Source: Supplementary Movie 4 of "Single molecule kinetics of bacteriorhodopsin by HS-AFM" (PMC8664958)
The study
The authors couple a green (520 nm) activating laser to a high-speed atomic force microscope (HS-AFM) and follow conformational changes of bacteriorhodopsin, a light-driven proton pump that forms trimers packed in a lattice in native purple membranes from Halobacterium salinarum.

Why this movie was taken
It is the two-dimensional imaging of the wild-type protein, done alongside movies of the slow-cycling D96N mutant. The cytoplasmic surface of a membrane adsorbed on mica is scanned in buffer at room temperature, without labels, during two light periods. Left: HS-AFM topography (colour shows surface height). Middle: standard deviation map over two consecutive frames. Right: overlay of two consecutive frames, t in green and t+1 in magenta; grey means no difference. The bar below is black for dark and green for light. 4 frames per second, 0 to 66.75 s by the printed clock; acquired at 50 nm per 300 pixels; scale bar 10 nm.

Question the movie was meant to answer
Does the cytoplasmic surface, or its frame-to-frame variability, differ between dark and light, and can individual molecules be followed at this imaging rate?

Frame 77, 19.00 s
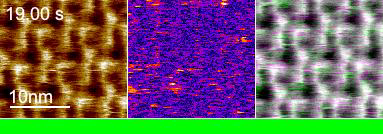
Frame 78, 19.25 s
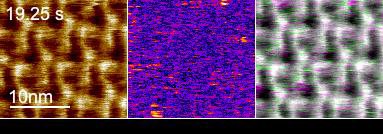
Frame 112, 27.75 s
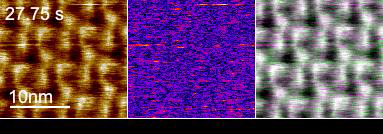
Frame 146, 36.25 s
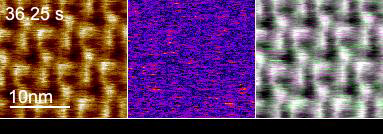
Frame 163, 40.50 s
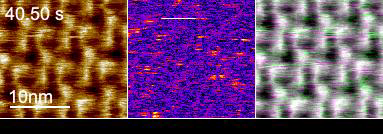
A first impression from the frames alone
Possible seesaw: the edge of the deep gap changes in the opposite sense to the groove. In several sampled overlays the groove and the neighbouring deep gap or its flank carry opposite signs: 13.25, 19.00-19.25, 49.25, 59.00, and the series 62.75, 63.00, 63.25 s, where both reverse each time. The notes describe only an adjacent protrusion dropping as the groove fills. A second pole a few nanometres away, next to the probably lipid-filled gap, could mean that an opening protomer pulls on a neighbouring loop or locally rearranges lipid, so the moving unit would be larger than one E-F loop. The gap lies on later scan lines, so single-line levelling does not easily explain it. A small slow-axis shift of the image could.

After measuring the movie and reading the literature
Gap rim dips when a nearby groove fills
When light makes one bacteriorhodopsin molecule open and fill a nearby groove, the rim of the neighbouring deep gap tends to drop slightly, probably because part of the protein surface has moved away from it, though the cause was not tested directly.

Three tests that would settle the cause could not be run: rotating the scan on one patch, comparing with a tip-convolved structure, and scanning fast lines through both groove and gap rim. One that was run, partial correlation with the moving ridge, came out against the simplest version of my reading. What follows is a description of two membrane patches with an inferred cause.

In the dark the wild-type lattice is still. In light one groove per unit cell flickers, filling while the ridge beside it drops. After sub-pixel registration, the rims of the deep gap below also tend to fall as the groove fills: left flank r -0.24 (5 of 5 grooves), right flank -0.21 (6 of 6), against -0.07 and +0.07 in the dark. This survives line levelling, the separately rendered left panel, and all three lit sub-periods, and is absent between different cells. A slow-axis shift does not explain it.

It is not a balanced seesaw. Groove +72 grey levels goes with ridge -34, flanks -12 and -5.5, gap floor -2.5. About a third of large groove steps have a same-sign flank. Of the named times, 62.75-63.25, 49.25 and 59.00 s show opposite signs at a flank; 13.25 and 19.00-19.25 s do not show a groove event there. The colour reversal is partly bookkeeping, because neighbouring overlays share a frame.

The D96N mutant repeats it: gap edge r -0.47 in decay and -0.19 in light, 14 of 14 sites each, +0.07 in the first dark period. Its lattice is turned 180 degrees in the image and the dipping rim is above the groove, not below. This favours a lattice-fixed signal, though I do not know the slow-scan directions. In decay, mirror positions were also weakly negative (11 of 14), so specificity is clearest in lit frames.

The paper reports the E-F loop moving about 5 A, losing height in one place and gaining it in another. A rim drop is a plausible by-product, and gap floors hardly change. Yet the groove's memory fades in about eight scan lines while the flank 14 lines later still correlates, and the left flank falls in light even with the groove closed. A second protomer bordering the gap may contribute. Lipid movement or a lever is neither shown nor needed; clipping near the display floor could hide small floor changes.

Supplementary Fig. 3, the figure of this movie, does not plot gap rims.

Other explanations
1. A second protomer bordering the gap opens and vacates its gap side, independently or weakly coupled (about 20%). For: left flank falls in lit frames with the groove closed, row-timing puzzle, partial correlations. Against: groove-groove correlations between cells are small (-0.09 to 0.18), though these test only the groove-filling protomers, not those bordering the gap.
2. Lever-like pull or lipid rearrangement (about 5%). For: light-dependent, found in both proteins. Against: small, graded, and the floor barely moves. Caveat: floor pixels lie near the display floor (7-19 of 255), so drops could be clipped; lipid was never imaged.
3. Slow-axis image shift (about 3%). Against: flank r unchanged by registration and gradient regression, and near zero in dark.
4. Levelling, channel bleed, compression or another imaging effect (about 12%). For: channels leak (same-frame residual r=0.49), levelling weakens the effect, the upper-left mirror is negative too, and slow-scan direction is unknown. Against: flanks survive levelling and the separate left panel; D96N repeats it in 14/14 sites.

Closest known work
PMC8664958 (opened; source paper, and the only paper opened): same paired height loss and gain when the E-F loop moves. Left as new: a small drop at the rim of the neighbouring deep gap, along the slow axis, tied to single groove fillings.
Not opened, listing openings only: PMC2685002 (projection difference maps of photocycle intermediates; ensemble), PMC9278134 (simulations of archaeal lipids and the trimer; no height imaging), PMC5974397 (HS-AFM of rhodopsin oligomers). Shibata et al. and Vonck 2000, cited in the paper or review file, were not found in the searches, so an earlier report of the same rim change cannot be excluded.

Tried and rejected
First registration had a sign error and diverged; replaced in checks. Slow-axis drift, gain and gradient nuisance, per-line offset and cross-cell pairing do not explain the flank signal. Channel bleed is real but the left panel gives the same flanks. Deep-gap floor as second pole: rejected within the display range. Rim as a simple extension of the ridge by partial correlation: came out against. Event-by-event seesaw: rejected, 65% and 63% opposite signs versus 57% and 45% at mirrors. Not run: registered event counts (output cut), right flank in D96N, Movie 1 control.

